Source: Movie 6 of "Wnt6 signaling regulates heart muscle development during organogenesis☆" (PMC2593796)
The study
The authors alter Wnt6 levels in Xenopus embryos, either with injected antisense morpholinos designed to block Wnt6 production or with heat-shock-induced overexpression, and examine heart development.

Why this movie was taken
It is part of a set of live recordings of the heart area at stage 42, comparing embryos injected with Wnt6 morpholinos (MO2 or MO3) with embryos injected with a control morpholino (control shown in a separate movie, Movie 4). This embryo received Wnt6 MO3 at an early cleavage stage; the exact dose for this embryo is not stated. Single panel, one embryo, anterior to the right. The frames look like ordinary visible-light colour video; no fluorescent marker or stain is mentioned, so colours are presumably the natural appearance of the tissue. The frames carry no labels, clock or scale bar; frame interval, duration and magnification are not given.

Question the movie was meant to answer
What do the morphology and any movement of the heart area look like in a living stage 42 embryo injected with Wnt6 MO3?

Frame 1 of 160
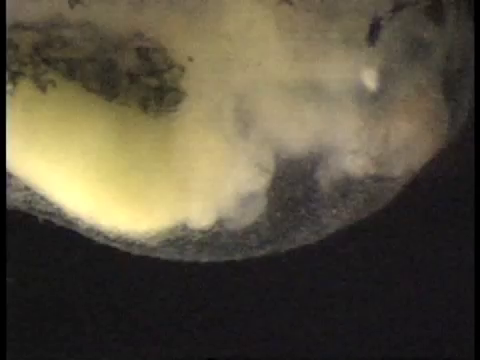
This is the ventral heart region of a living stage 42 Xenopus tadpole, lying between the pharynx and the yolk-rich gut and liver region. In a normal tadpole of this age, the looped heart tube has formed atria, a ventricle and an outflow tract. Cardiomyocytes contract in sequence inside a fluid-filled pericardial cavity, moving blood from the sinus venosus toward the gill arches. This embryo received a morpholino meant to block production of Wnt6, a secreted signal, so the movie tests whether a heart built with reduced Wnt6 has normal shape and still beats.

Trunk and head tissue are intact: the gut mass is pale and opaque with its yolk, branched melanophores cover its dorsal flank, and thin skin encloses the belly. Just anterior to the gut, the skin bounds a clear space that is probably the pericardial cavity. Pale tissue borders it dorsally and on both sides, with a rounded, translucent lobe at its posterior edge. Heart muscle could be part of this tissue, but liver or pharyngeal tissue would look similar, and I cannot make out separate chambers or an obvious blood-red pool. Beating cannot be judged from one frame; rhythmic movement would help identify the heart.

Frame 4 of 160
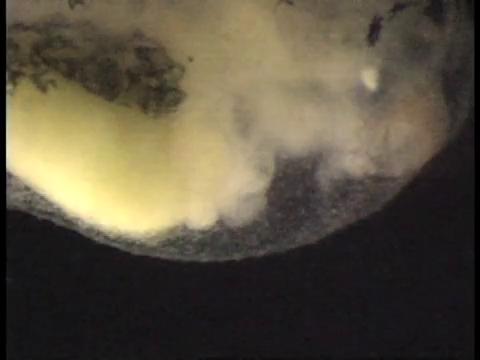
The posterior lobe, beside the gut at the edge of the clear cavity, is narrowing. Its translucent centre shrinks stepwise over these frames as paler, more opaque tissue takes its place, and its ventral edge begins to draw inward. The fine dark crease in the tissue just dorsal to it gives way to a small diffuse grey area beside the cavity. The gut mass, melanophores and belly skin hold still, so the whole embryo has not shifted.

This fits a contractile chamber, probably part of the heart: a fluid-filled lumen narrowing as its muscular wall shortens and thickens would become more opaque. The grey area could then be a neighbouring space receiving fluid, though a displaced wall would look similar, as would liver or gut tissue tugged by a nearby beat. The change runs in one direction only, so a heartbeat is not yet shown; the translucent centre would have to reopen and narrow repeatedly. The tissue anterior to the cavity and along its roof shows no clear movement.

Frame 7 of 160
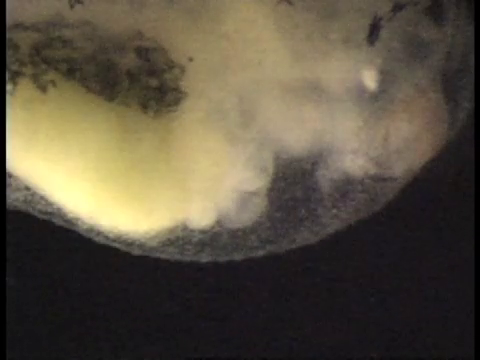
The posterior lobe now relaxes and reopens, completing the return half of the movement seen earlier. It is still opaque at first, then its translucent centre reappears and enlarges over the last two frames, and the fine crease at its dorsal edge returns. Because the gut and skin stay still, this supports local contraction and refilling, probably of a heart chamber or the venous inflow, over one-way drift.

A second site changes in the opposite sense: a dark patch further dorsal, beside the gut, is distinct while the lobe is opaque, then fades as the lobe clears. If both are fluid-filled spaces, one may be emptying as the other fills, as happens between successive chambers of a normal heart. I cannot see blood pass between them, and a fold shifted by the lobe's movement would look similar. One narrowing and reopening makes a heartbeat likely despite the Wnt6 morpholino, but regular rhythm needs further cycles. The clear cavity keeps its shape.

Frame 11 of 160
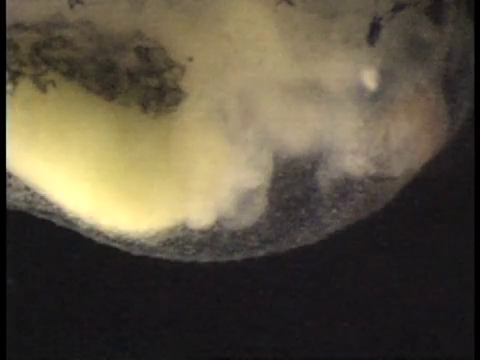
The posterior lobe stays open after its first contraction, so the probable heart chamber is in its relaxed, filling phase rather than starting another beat. Its translucent centre remains clear and slightly enlarges over these frames, and its ventral edge eases outward. Fluid entering a relaxed chamber would explain both.

The dorsal patch beside the gut is now at its faintest, while a thin dark streak appears just posterior to it, nearer the gut. If the patch is a fluid-filled chamber feeding the lobe, it is probably emptied or contracted now; the streak could be an inflow space filling behind it, or simply a wall shifted toward the gut. The grey area at the lobe's dorsal border also fades and its edge sinks back from the cavity, as would a space that drains while the lobe refills.

The tissue along the cavity's roof and far side is still. A second contraction has not yet come, so rhythm remains unproven.

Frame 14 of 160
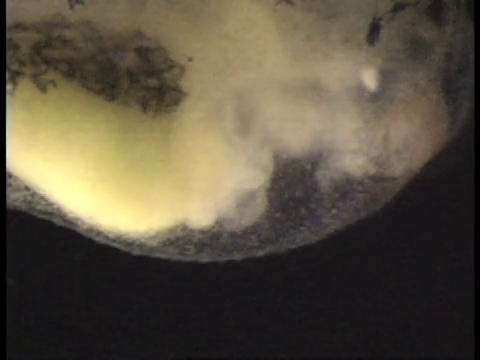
The dorsal patch beside the gut darkens while the posterior lobe is still open, so the two sites change at different times and are not simply opposite. The patch goes from barely visible to a distinct dark, elongated spot, mostly in the first two steps, and the streak that lay posterior to it fades. The lobe keeps its translucent centre and its ventral edge is at its furthest out; its centre is only slightly paler at the end, with a rounded, opaque fold dorsal to it. The last two frames are nearly identical, which is a repeated video frame and not a pause in the heart.

A thin-walled atrium that relaxes and refills just before the ventricle contracts would give this order, with the lobe as ventricle. A fold opened by changing tension could also darken, and no blood flow is visible. The second contraction of the lobe is still to come. The tissue along the cavity's roof and anterior side stays still, so visible movement in this morphant remains confined to the posterior side.

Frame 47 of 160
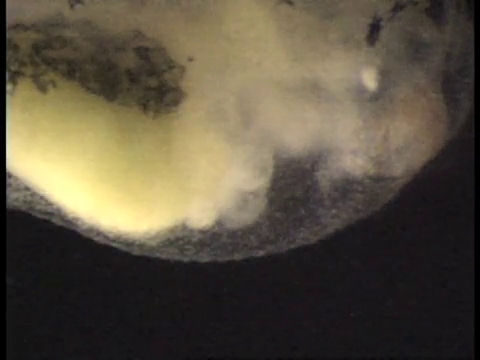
The posterior lobe and the dorsal patch move rhythmically, so contraction persists in this Wnt6 morphant, most likely as a heartbeat. Three further contractions have run since the last view, about 13 frames apart and with none missed, which a single twitch or drift could not produce. In the latest cycle the patch is faintest while the lobe is open, with some mottling inside it. The patch then darkens before the lobe clouds over, stays dark while the lobe is opaque, and fades as mottled detail returns in the lobe.

An offset like this would fit neighbouring heart spaces filling and emptying in sequence, as atrium and ventricle normally do, but a fold pulled open by the beat could also produce it. Blood is still not visible, so I cannot tell whether this motion pumps effectively. The clear cavity and gut look unchanged, with no sign of swelling or collapse.

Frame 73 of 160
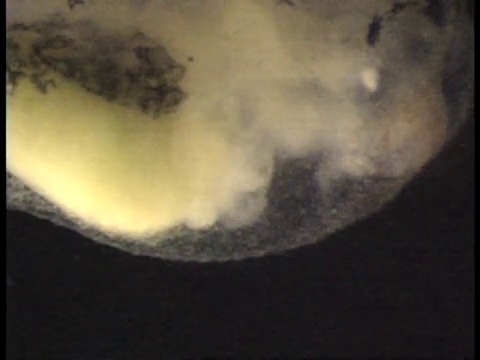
The posterior lobe and dorsal patch still beat in the same order, with a cycle of about 13 frames, so contraction has held up over this stretch in the Wnt6 morphant. The patch is faintest when the lobe is open, then darkens while the lobe is still open. The lobe clouds over next, and both reach their dark and opaque extremes together before the patch fades abruptly as mottled detail returns in the lobe.

This order fits an atrium emptying into a ventricle, then refilling before and during ventricular contraction. The lobe is therefore probably ventricle and the patch probably atrium, which also suits their ventral and dorsal positions in a normal tadpole heart. Passive folding remains possible, since no blood is seen crossing between them.

The lobe's ventral edge draws inward at each contraction by roughly a tenth of the lobe's height, so its muscular wall does shorten. The lobe fills only the posterior side of the clear cavity; whether that means a small heart cannot be judged from this embryo alone.

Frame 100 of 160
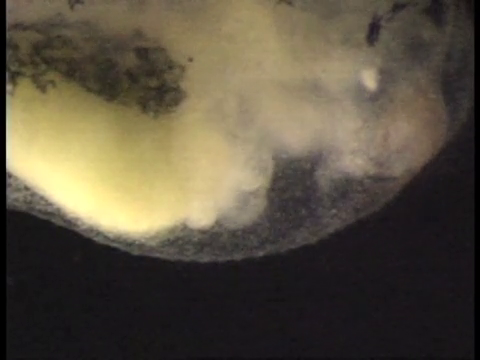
The probable heart keeps beating without visible change in this Wnt6 morphant. The lobe and dorsal patch repeat the same sequence about every 13 frames, with no dropped beat in the cycle followed here, so the tissue driving them is still excitable and coordinated.

The patch's abrupt fade coincides with the lobe's first mottled reopening, and the lobe clears further while the patch stays faint, as expected if an atrium empties into a relaxing ventricle. The patch then darkens while the lobe is still clear, about three frames, or nearly a quarter of a cycle, before the lobe clouds. Such a lag would fit atrial relaxation starting before ventricular contraction; in vertebrate hearts, slow conduction at the atrioventricular junction delays the ventricle. A passive fold could produce part of this timing.

As the lobe closes, its ventral and anterior edges draw inward while the tissue at its dorsal border bulges slightly into the clear cavity. That opposite movement suggests fluid is pushed dorsally and forward, perhaps toward the outflow tract. Beating therefore persists, but the volume pumped remains unknown.

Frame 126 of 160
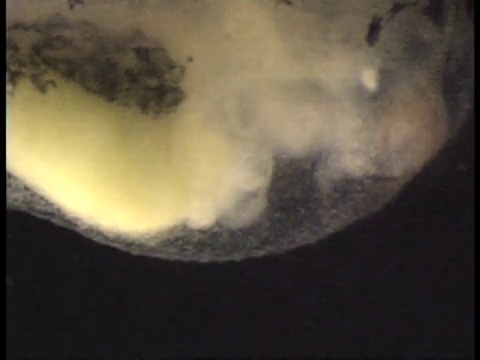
The probable heart is still beating in this Wnt6 morphant with no visible decline. The lobe and dorsal patch return to nearly the same state every 13 frames or so, which argues for a stable pacemaker, though without a frame interval it gives no heart rate.

The latest cycle separates the phases. The lobe, probably ventricle, stays open for roughly half the cycle, closes over about four frames, and reopens within two or three as the patch fades. The patch, probably atrium, darkens before the lobe closes and stays dark while it is opaque, again consistent with atrial filling around ventricular contraction.

As the lobe closes, a faint grey area also shows at its dorsal edge beside the clear cavity, and the tissue there bulges outward while the lobe's ventral edge draws in. An outflow space receiving ejected fluid would do both, although a wall displaced by the beat could look the same. No blood is seen passing, so rhythm is preserved while chamber size and output remain unmeasured.

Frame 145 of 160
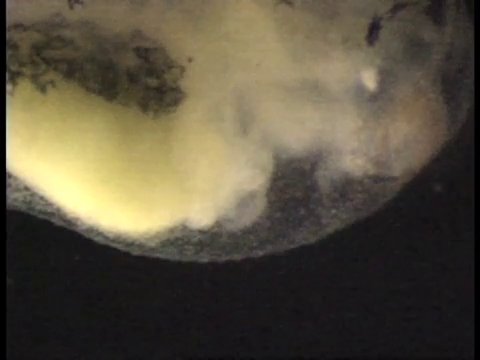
The probable heart goes on beating unchanged in this Wnt6 morphant, so its pacemaker and conduction show no sign of failing. After a full cycle of about 13 frames, the lobe is again open with the dorsal patch dark. In between, the lobe clouds over, reopens as the patch fades, and clears before the patch darkens again.

The grey area at the lobe's dorsal edge beside the cavity also recurs. It appears as the lobe closes and lingers into early reopening, then fades. That timing would suit an outflow space filled by ventricular ejection and draining slightly later, although a wall displaced by the beat could look similar.

During filling, a small pale spot shows inside the lobe, perhaps an inner wall fold or early muscle ridge; it is too indistinct to identify. The lobe's ventral edge draws in with the contraction and returns, while the clear cavity's roof and far wall stay put, so local muscle shortening persists; chamber size and output remain unmeasured.

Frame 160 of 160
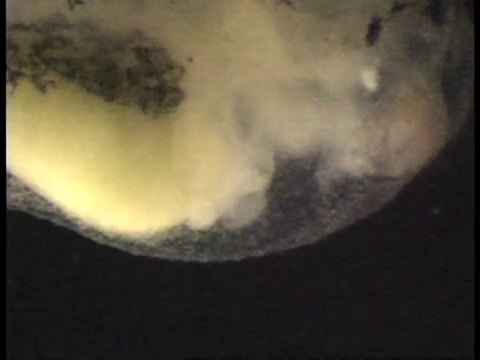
The probable heart completes one more cycle and starts another contraction as the movie ends, so this Wnt6 morphant beats steadily throughout. The lobe, probably ventricle, clouds over while the dorsal patch, probably atrium, stays dark. The patch then fades as the lobe reopens, and darkens again while the lobe is still clear. In the last frame the lobe is closing once more, matching its state about 13 frames earlier. The pale spot inside the lobe returns during reopening, so it is probably a real inner fold or muscle ridge.

Repeated, ordered movement suggests working cardiomyocytes, a stable pacemaker and conduction between two regions, although passive folding could still explain part of the patch's change. The lobe's ventral edge again draws inward and relaxes, but no blood is seen passing. Whether reduced Wnt6 altered chamber size, wall thickness or output therefore needs the control embryo, and the movie itself does not show how far Wnt6 was reduced.

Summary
A tadpole heart pumps by coordinated contraction: pacemaker cells start each beat, and atrial and then ventricular muscle shortens, moving blood toward the outflow tract. In this Wnt6 morphant, a lobe beside the gut, probably the ventricle, narrowed and reopened in a regular rhythm from frame 1 to frame 160. It completed 12 contractions, most opaque around frames 5, 18, 31, 44, 58 and onward, about 13.2 frames apart with none missed, and began another at the end. At each contraction its ventral edge drew inward by roughly a tenth of its height, so the wall shortens.

A dorsal patch, probably the atrium, darkened about three frames before the lobe closed and faded as it reopened, in every cycle. This suits an atrium refilling around ventricular contraction and emptying into the relaxing ventricle, though passive folding could contribute. At the lobe's dorsal border a grey area appeared and bulged slightly into the cavity as the lobe closed, then receded, perhaps an outflow space. The body, skin and far walls of the cavity stayed still. The file gives no time scale. Every sixth frame or so is a repeat, as when 25-per-second video is stored at 30; if so, the rate is about 137 beats per minute, but this is a guess.

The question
The movie answers the question partly. It clearly shows rhythmic contraction: the lobe is open in frames 11, 14, 47 and 126, most opaque near frames 5, 18 and 31, and closing again at frame 160. A second, offset site makes an atrium and ventricle working in sequence probable. The control embryo (Movie 4) beats with nearly the same period, about 13.3 file frames, and also shows a dorsal patch that darkens while its lobe is opaque, which supports this reading. Beat rate and order are therefore not obviously altered here. Another Wnt6 MO3 embryo (Movie 8) moves only faintly, about every 27 frames, so morphants differ.

Morphology is less clear. A compact lobe lies against the gut at the posterior side of a clear, probably pericardial, cavity, but I cannot trace chamber boundaries, wall thickness, looping or outflow tract. Magnification is not given, so sizes cannot be compared directly. One embryo cannot show that Wnt6 reduction changed the heart; that needs numbers of embryos and evidence of the knockdown.

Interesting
First, pale folds appear inside the lobe as it reopens (frames 22, 35, 142 and 155). They could be early trabeculae or an infolded, thickened wall; wall overlap could look similar. In Xenopus, Wnt6 from the epidermis favours pericardium close by, while myocardium forms farther away (PMC9363125), so extra muscle after knockdown is a reasonable guess. My confidence is low. Sections or confocal stacks stained for cardiac troponin, in morphant and control, would test this.

Second, the clear cavity looks large beside the lobe: in the control, the lobe almost touches the pharyngeal tissue in front, whereas here a wide gap separates them. This could mean a small heart, altered pericardium, fluid build-up, or viewing angle. Xenopus tadpoles with impaired heart function develop oedema after stage 41 (PMC4990356). My confidence is low. Matched measurements of ventricle and cavity area in controls, MO2 and MO3 embryos, plus rescue with morpholino-resistant Wnt6, would test it.

Third, the lobe's edge moves about as far in the image as the control's, so weak contraction is not shown. Yet the control's open lobe looks slightly pinker than when closed, and this one does not. Blood may be sparse, or hidden by thick tissue or lighting; my confidence is low. High-speed imaging of labelled blood cells would measure output, and calcium imaging would check conduction.

